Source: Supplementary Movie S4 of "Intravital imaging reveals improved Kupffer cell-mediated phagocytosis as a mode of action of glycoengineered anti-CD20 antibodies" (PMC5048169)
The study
The authors use intravital two-photon imaging of the liver in living mice, with other assays, to examine how different anti-CD20 antibodies act on circulating B cells and what part Kupffer cells (the resident macrophages of the liver) play.

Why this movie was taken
It is one of a pair comparing two clinical anti-human CD20 antibodies, rituximab and GA101 (obinutuzumab), at the same low dose; this one is rituximab, 0.4 µg. The mouse is transgenic for human CD20 (hCD20Tg). Before imaging it received i.v. FITC-conjugated anti-F4/80 antibody, marking Kupffer cells (green), and PE-labelled anti-B220 Fab fragments, marking B cells (red). Single panel, 49 frames. A scale bar is drawn without a printed value; the related still figure uses 20 µm, but it is unsure whether this applies here. No clock is printed, the frame interval is not given, and it is not stated whether the film starts before or after the rituximab injection.

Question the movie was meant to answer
How do B cells behave in the liver, relative to Kupffer cells, when a low dose of rituximab is given?

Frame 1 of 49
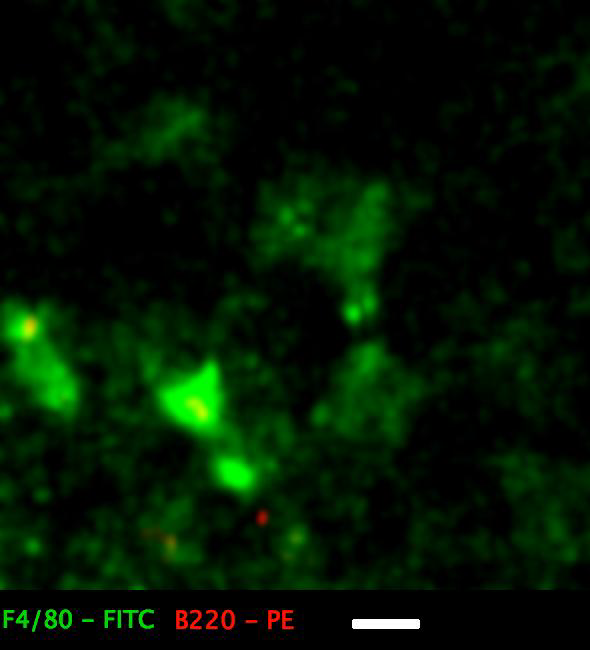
Kupffer cells sit in the liver sinusoids, where they sample slow-flowing blood and capture particles, including antibody-coated cells. Circulating B cells pass through the same channels, and in this mouse they carry human CD20, so rituximab can bind them. From other work, the antibody's Fc tail then engages Fcγ receptors on Kupffer cells, which can arrest B cells and engulf them. B220 is tagged with Fab fragments, which have no Fc and so should not trigger that capture themselves. The film asks whether a low rituximab dose, which may coat B cells only sparsely, is enough for it.

At the start, F4/80 outlines several Kupffer cells: one strongly labelled, angular cell with a rounded body beside it, an elongated neighbour, and fainter cells that probably lie partly out of the focal plane. B cell signal is sparse. One small B220 spot lies free of F4/80 near the rounded body, while others overlap the angular cell and the end of the elongated one. These overlaps could be attached B cells, engulfed B cell material, label taken up by the phagocyte, or autofluorescence. The spots look small for whole B cells if the bar is 20 µm. A single frame cannot show capture, nor whether rituximab is already present.

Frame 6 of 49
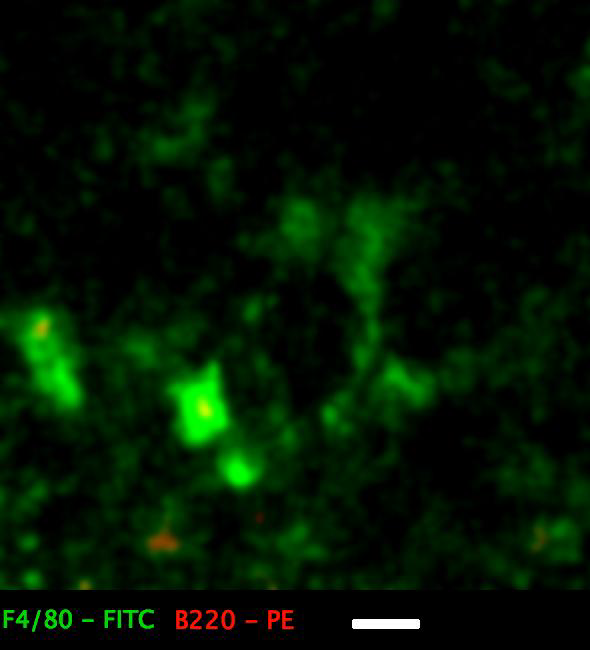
The Kupffer cells hold their positions in the sinusoids, and no whole B cell comes into view; the B220 signal around them flickers at places that recur. The free spot beside the rounded body is gone in frame 2, but weak signal is back at almost the same place in frames 3 and 6. Another spot, toward the lower edge, shows with varying strength at one site in frames 2 to 5. Blood flow would rarely return material to the same places, so these are more likely small objects held in the tissue and drifting through focus than B cells passing by.

The spots overlapping the angular and elongated Kupffer cells persist and stay with their hosts, even as the angular cell changes outline, extending and withdrawing short projections. That favours material held on or inside the phagocyte, or autofluorescence, over chance overlap with passing cells.

The best candidate for a lingering B cell is the B220 patch beside a faint F4/80 area below the angular cell. It strengthens by frame 3 and remains, changing shape. It could be a tethered cell, slow traffic or debris; no engulfment is visible.

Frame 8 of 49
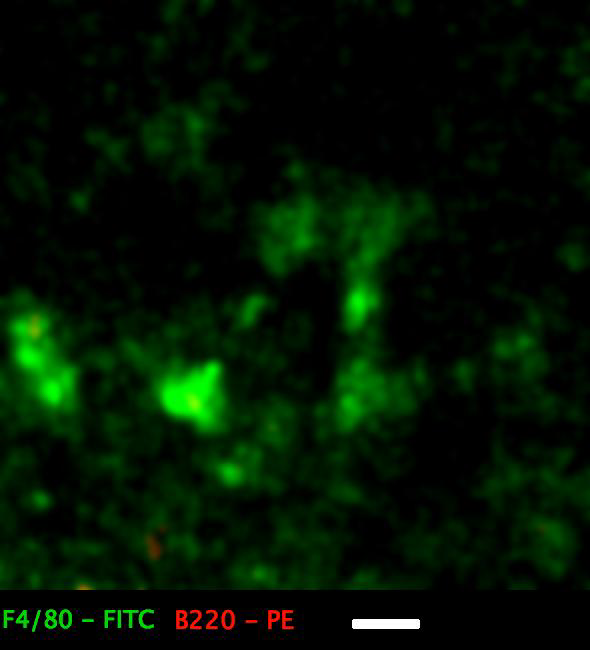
The B cells still show no sign of building up on Kupffer cells, and the small B220 spots seen here lie where signal was seen before. One below the rounded body in frame 7 is close to a spot from frame 5, and one cut off by the lower border stays through frames 6 to 8. They therefore say little about traffic in the blood and are probably held in place. The lingering patch below the angular cell draws out a thin extension in frame 7, then is narrower and weaker in frame 8. A tethered B cell pulled by flow could look like this, but so could debris or a cell leaving the optical plane, and its B220 signal has not moved into a Kupffer cell.

The angular Kupffer cell goes from squarish to roughly triangular and keeps its B220 spot, which dims by frame 8, too briefly to indicate digestion. Its neighbours shift the same way by a similar small amount while the rounded body fades and the branching cell brightens in places, so the tissue probably moved through focus. The projections I described earlier may therefore be partly a change of optical section.

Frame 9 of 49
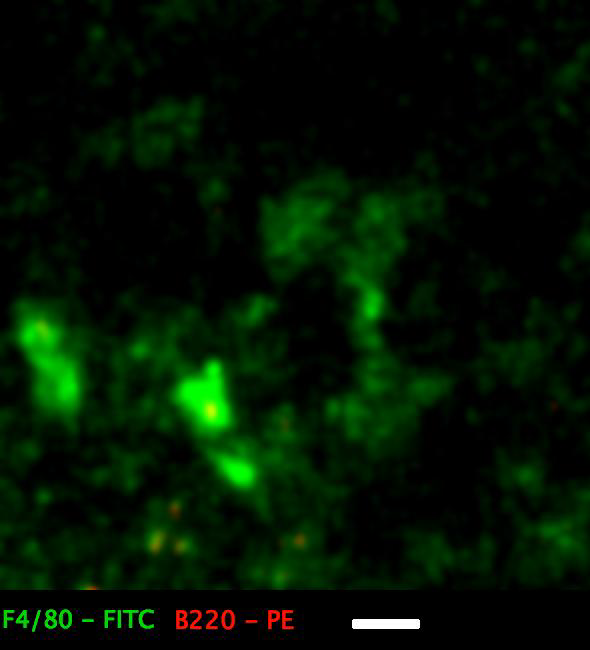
The B cells still show no clear arrest on Kupffer cells, and the best candidate for a lingering one now looks less like a single intact cell. Where the patch lay below the angular Kupffer cell, the B220 signal is now three small separate spots, two of them overlapping weak F4/80 signal. They could be fragments held on a thin Kupffer process, separate particles in the sinusoid, or autofluorescent granules, which can appear in both channels. The small B220 spot farther along the lower edge lies where one was seen in frames 2 to 4, so it is probably the same held object back in focus and not a newly arrived cell.

The angular Kupffer cell keeps its B220 spot, which brightens again, so its earlier dimming was probably focus rather than loss of material. The elongated cell keeps its spot too. The rounded body returns strongly, tapering toward the angular cell, and may be part of it or a neighbour. Because the Kupffer cells all shift the same way, tissue movement probably explains much of this, without active migration.

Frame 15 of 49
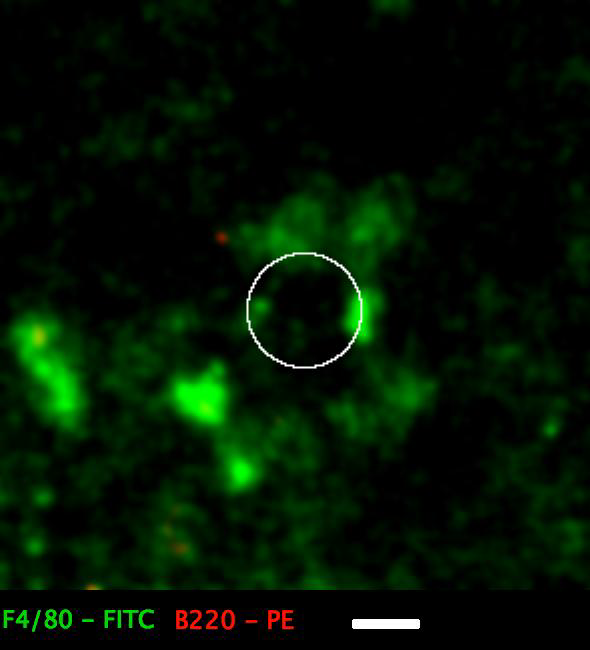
The Kupffer cells still gather no visible B cells, and the B220 signals that last behave like material fixed in place. The small spots below the angular cell fade almost completely by frame 12, then return weakly at nearly the same site by frame 15. That suggests retained fragments or autofluorescent granules drifting through focus rather than a B cell breaking up, so frame 9's apparent splitting deserves less weight. The angular and elongated cells keep their spots, with fluctuating brightness but no steady loss that would suggest digestion.

A distinct B220 spot now lies at the edge of the upper F4/80-labelled area. A fainter one was near there in frame 11 but not in frame 12 or 14, so repeated passage or a focus change is as likely as capture.

The branching Kupffer cell's thin process looks continuous in frame 11, then interrupted, probably as it leaves the optical section. The authors' circle beside it encloses no clear B220 signal yet; it may mark where to watch next.

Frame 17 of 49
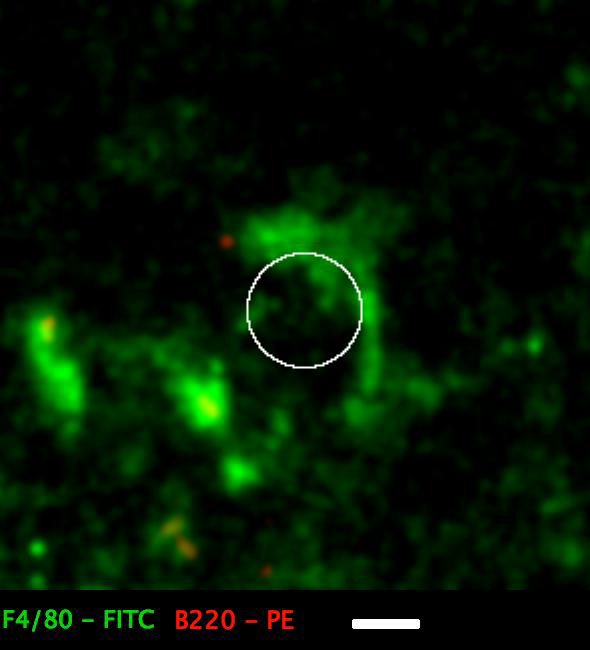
The B220 material keeps returning to the same places, which suggests it is mostly held in the tissue and moving in and out of focus, with no new B cell clearly arriving on a Kupffer cell. The spot at the edge of the upper F4/80 area disappears in frame 16 and is back at almost the same site in frame 17. This makes repeated passage less likely than I allowed earlier, though it still lies beside the F4/80 signal rather than inside it. The angular cell's spot also nearly vanishes in frame 16 and returns. Below that cell, one spot becomes two elongated ones overlapping weak F4/80, as fragments, granules or a partly sectioned cell might.

The branching Kupffer cell shows a compact bright segment in frames 15 and 16, then a continuous process linking its upper and lower parts. A change that fast is probably refocusing, although an F4/80-labelled lobe inside the circle could be a real extension. The circle still holds no clear B220 signal.

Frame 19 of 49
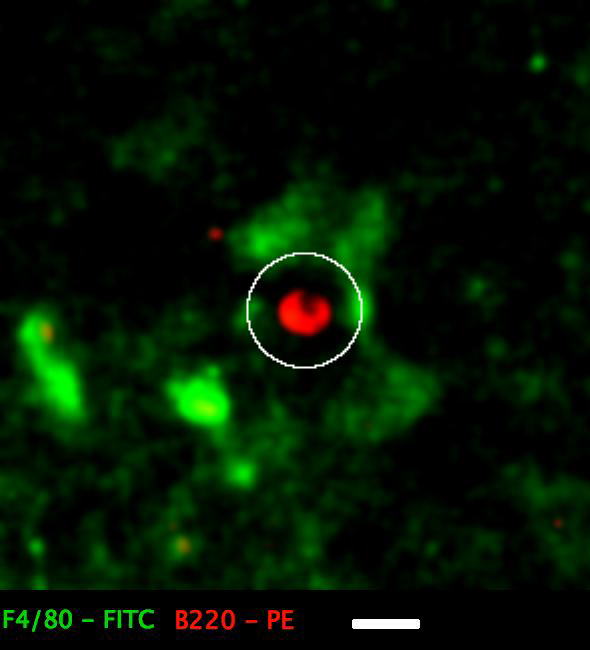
A B cell has now entered the sinusoidal space bordered by the branching Kupffer cell. Its rounded B220-labelled body is absent in frame 18 and fully present in frame 19, so it probably came in with the blood, though from a neighbouring optical plane is also possible. It covers about three times the area of the largest earlier B220 patch, so the earlier spots, including the "lingering" patch, were probably fragments or granules rather than whole B cells. It spans about three-quarters of the scale bar, which would be large for a resting mouse B cell if the bar were 20 µm.

No F4/80 signal wraps the B cell, so engulfment is not visible, and one frame cannot show arrest. An unlabelled gap sets it clearly apart from F4/80 on most sides, but facing the branching cell's process the gap is only about a tenth of the scale bar, close to the detail these images resolve, so touching there cannot be excluded. The F4/80 lobe inside the circle in frame 18 is gone while the process beside it brightens. The lobe was also missing beside a bright process in frames 15 and 16, with no B cell present, so refocusing explains this better than displacement by the arriving cell. The B cell's notch could reflect uneven surface labelling or movement during scanning.

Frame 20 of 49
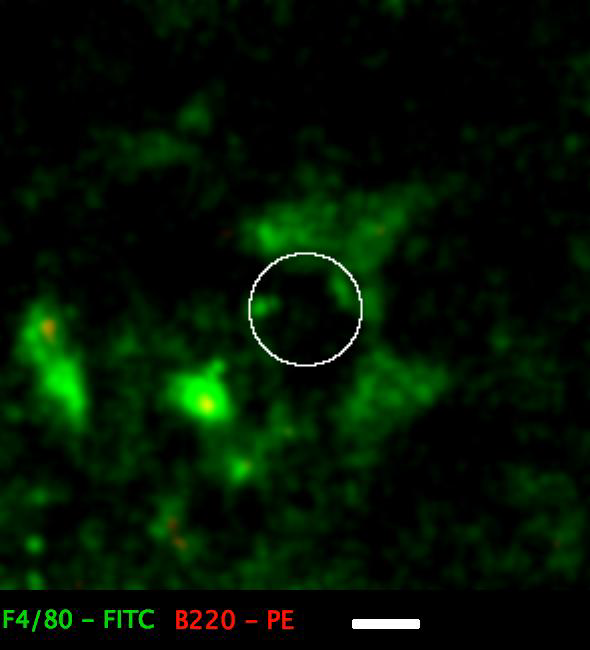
The B cell has left the sinusoidal space after a single frame, which fits a cell carried through by blood, perhaps after a brief touch, and not one held by the Kupffer cell. No B220 signal remains inside the circle, and the surrounding Kupffer cells are still in view, so a focus shift alone is a less likely reason for losing so large a body. The neighbouring F4/80 areas gain no comparable B220 signal. A faint speck does appear in the upper arm of the branching cell, where none was seen before. It could be a scrap left behind, but it lies well away from where the B cell sat and is so weak that a granule coming into focus is at least as likely; engulfment is not supported. Either too little rituximab coats this cell for Fcγ receptors to grip it, it never touched the Kupffer cell, or rituximab had not yet been given. In the companion GA101 film, before antibody is given, a B cell likewise shows beside a Kupffer cell for one frame and is then gone, so such a visit needs no antibody to explain it.

The F4/80 lobe is partly back inside the circle, as expected if it drifts in and out of focus.

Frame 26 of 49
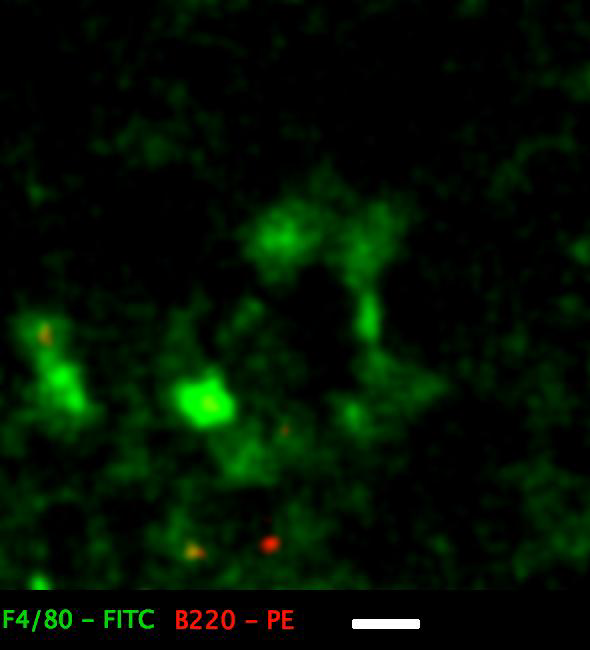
The sinusoidal space beside the branching Kupffer cell stays free of B cells: no body like the one in frame 19 returns, and no B220 signal builds up in the bordering F4/80 areas. The faint speck in the upper arm of the branching cell flickers in frames 22, 24 and 25 without growing. This supports a brief passage, without visible capture, though a cell held outside the optical plane would be missed.

The lobe bordering this space is gone again by frame 22 as the neighbouring process brightens, with no B cell present, which again points to refocusing or a slight shift of the process. The process also looks interrupted in frame 25 and bright again in frame 26.

The angular and elongated Kupffer cells keep their fluctuating B220 spots. Toward the lower edge, B220 signal recurs near one site and is compact and bright in frame 26, clear of F4/80, with a paler spot over weak F4/80 signal nearby. The bright spot is much smaller than the frame 19 cell, so it is probably a fragment or a B cell clipped by the optical section, not a captured cell.

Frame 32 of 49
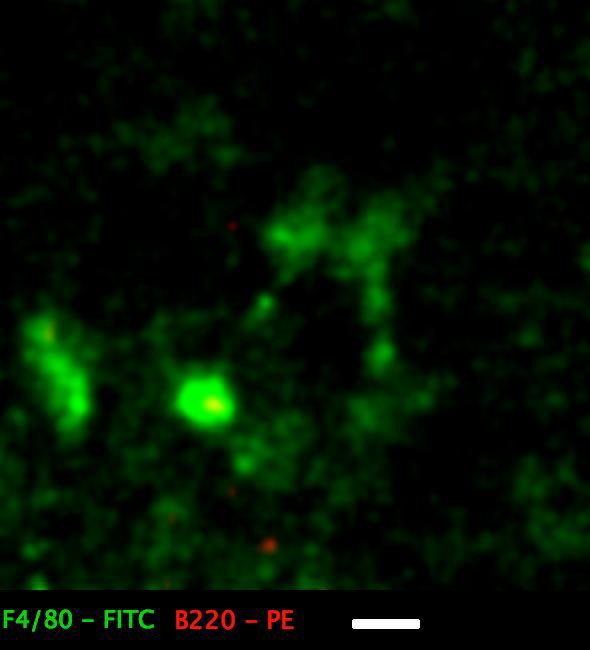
The sinusoidal space beside the branching Kupffer cell still holds no B cell, so the frame 19 passage remains the only clear whole-cell event and nothing has accumulated after it.

What does stay is the compact B220 spot toward the lower edge. It is present in every frame since 25 at nearly the same site, so it is held in place, not carried by blood. Its strength rises and falls without a trend and only faint F4/80 signal lies around it, so nothing shows a Kupffer cell gripping or digesting it. It is probably a stuck fragment or an autofluorescent granule; a B cell arrested mostly outside the optical plane is also possible. The paler spot near it in frame 26 weakens but returns faintly in frames 27, 29 and 30. It lies where the patch below the angular cell flickered early in the film, so it too is probably retained material.

The angular Kupffer cell keeps its B220 spot inside the F4/80 outline. The branching cell's process goes from a thin continuous strand to separate beads by frame 32, within the range of its earlier refocusing, so I would not call it retraction.

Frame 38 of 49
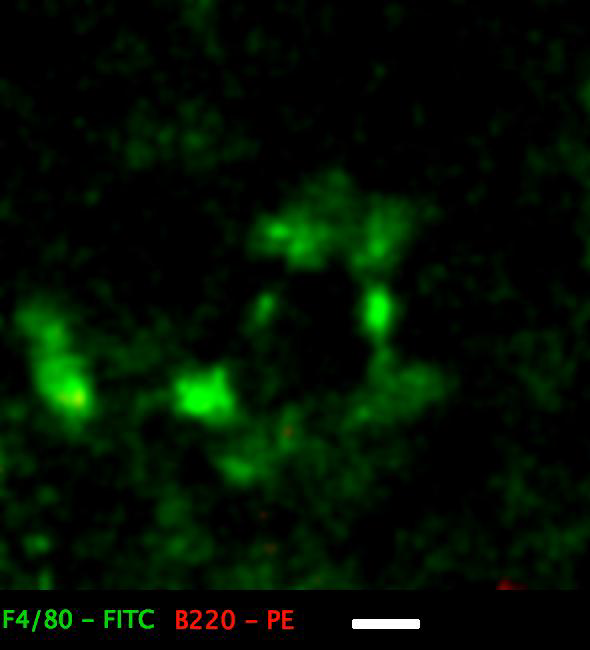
The B cells still do not accumulate on Kupffer cells, and the sinusoidal space beside the branching cell stays empty. The main activity is toward the lower edge, where the retained B220 spot is joined in frames 33 and 34 by a companion at the site of frame 1's free spot, which also showed signal in frames 23 and 25. So the companion is probably a second held object, not a new arrival. A third, larger patch appears in frame 35 where none was seen before, and nearly all of this signal is gone in frame 36. The patch could be a B cell briefly passing or clipped by the optical section, but the group never forms a rounded body like the one in frame 19. The companion is clear again in frame 37, and weak spots show at both older sites in frame 38, which favours fixed fragments or granules refocusing over digestion.

The angular Kupffer cell's spot is weak in frame 35, recovers in frame 36 and is no longer evident in frame 38, while the elongated cell's overlap now lies at its opposite end; neither change shows uptake or transport. The branching cell's process shortens, bends inward, then becomes a bright segment again, so real movement is possible alongside refocusing. A B220 patch cut off by the lower border in frame 38 may be an arriving B cell.

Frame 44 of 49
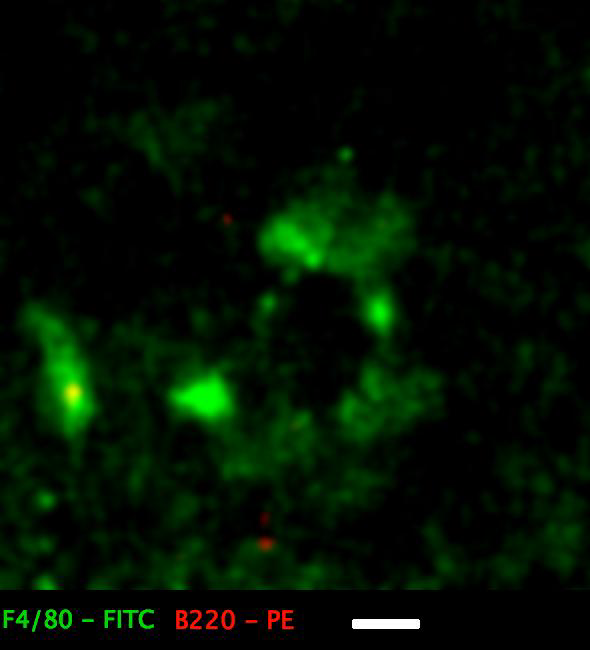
The Kupffer cells still capture no visible B cell, and the sinusoidal space beside the branching cell stays empty. The B220 patch cut off by the lower border in frame 38 weakens and does not move into view, so no arriving B cell can be claimed.

The B220 signal that remains belongs to fixed sites. Two spots toward the lower edge vary out of step: the upper is clearer in frames 39 and 42, the lower in frames 40, 43 and 44, and both are equally weak in frame 41. Two small objects anchored at slightly different depths would probably do this as the tissue moves through focus. Another small spot just beside and below the angular cell, seen on and off since early in the film, peaks in frame 39 and fades without disappearing for good.

The angular cell's spot, lost in frame 38, returns weakly in frame 39 and clearly in frames 40 to 42, so that loss was not digestion; it fades from view again in frames 43 and 44, as focus changes would also do. The elongated cell shows signal at both ends in frames 39 and 42, which suggests several retained particles or autofluorescent granules, not transport along the cell. The angular cell rounds up and then tapers again, with no target in its grip.

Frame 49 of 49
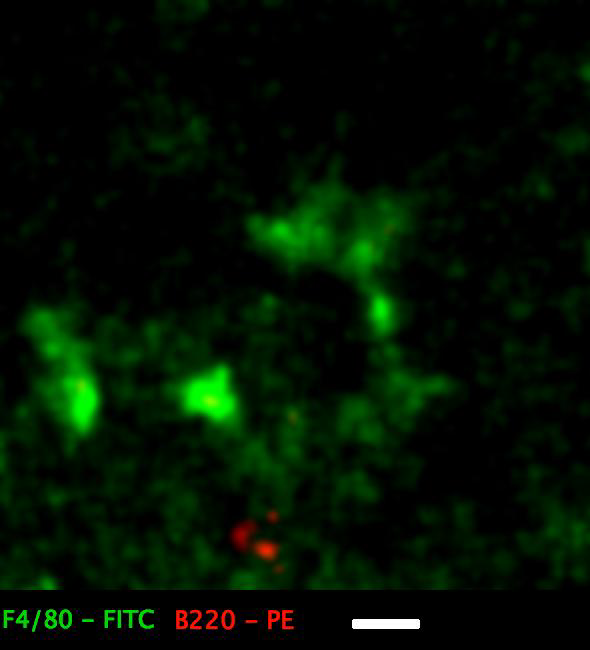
The B cells end the movie with no visible capture by a Kupffer cell, and the sinusoidal space beside the branching cell is still empty. The lower of the two fixed B220 spots near the lower edge stays throughout. The upper one is clear in frame 45, drops out in frames 46 and 47 and is back in frame 48.

In frame 49 a larger B220 patch joins them. The group repeats the arrangement of frame 35 almost exactly, with the patch at the same place, although nothing was seen there in between. That suggests the same held objects reached again at a rarely sampled depth, more than a new arrival. The group is about as wide as the frame 19 cell, so it could be one patchily labelled B cell lodged there, or a cluster of fragments; a second cell passing the same place is less likely. It lies in only weak, diffuse F4/80 signal, and the film ends before its fate is known.

The angular cell's faint internal B220 returns, without a nearby B cell being taken up. Overall, one clear passage and no engulfment fit weak capture at this dose, but one small field of uncertain timing cannot establish it.

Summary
Kupffer cells line the liver sinusoids and sample passing blood. From other work, they attach to antibody-coated B cells and engulf them soon afterward (reviewed in PMC5585239), so capture depends on contact and on enough antibody on the B cell for Fcγ receptors to grip.

Here the Kupffer cells hold their places throughout, with outline changes that are mostly probable refocusing. Small B220 spots recur at fixed sites from frame 1, including inside the angular and elongated Kupffer cells, and are probably retained fragments or autofluorescent granules. The only clear whole B cell appears in frame 19 in the space beside the branching Kupffer cell, with no F4/80 signal wrapping it, and is gone in frame 20. The space then stays empty. Toward the lower edge, one site shows a B220 spot in nearly every frame from 25, with a companion at the site of frame 1's free spot. A larger patch joins them only in frames 35 and 49, in the same arrangement both times. No engulfment is visible. Without a frame interval, these events cannot be given real durations.

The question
Partly. In this field, the clear B cell visits the space beside a Kupffer cell without visible arrest or uptake (frames 18 to 20), and no B cells accumulate on Kupffer cells afterward (frames 20 to 49). That fits weak capture at a low rituximab dose. In the companion GA101 film at the same dose, by contrast, F4/80 signal closes around B cells within one or two frames (47 s each) and remains around them for several more. The group of B220 spots in frame 49 could be a lodged B cell, but it has no strong F4/80 partner and the film ends before its fate is known.

One passage is too few to estimate how often capture occurs. Rituximab may not yet have been given, and cells outside the optical plane would be missed. In the companion film a B cell also appears beside a Kupffer cell for a single frame before any GA101, so a brief visit alone does not show that rituximab failed.

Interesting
Kupffer cells contain B220-channel spots from the first frame, and these return after fading. They could be old B cell remnants, ingested Fab or autofluorescent granules. Kupffer cells in the companion film carry similar two-channel spots before GA101, so anti-CD20 is not needed for them. I am fairly confident that they are retained, but not of their origin. Imaging before labelling, with spectral separation and a control Fab, would test this.

The B cell in frame 19 sits apart from most bordering F4/80 signal, but facing the branching cell's process the gap is only about a tenth of the scale bar. It could be plasma, thin unlabelled membrane or endothelium, or too small to resolve, so brief contact is possible. Confidence is low from one frame. A plasma dye, an endothelial label and faster volumetric imaging would show whether contact occurs.

B220 signal gathers repeatedly at one site near the lower edge (frames 25 to 35, 37 to 49), and the same group of spots forms in frames 35 and 49. A narrow or adhesive sinusoid could trap fragments, or hold a B cell mostly outside the optical plane. I am fairly sure that the site is fixed, but unsure why. Longer volumetric imaging with a vessel label and a cytoplasmic B cell reporter would separate intact cells from debris.

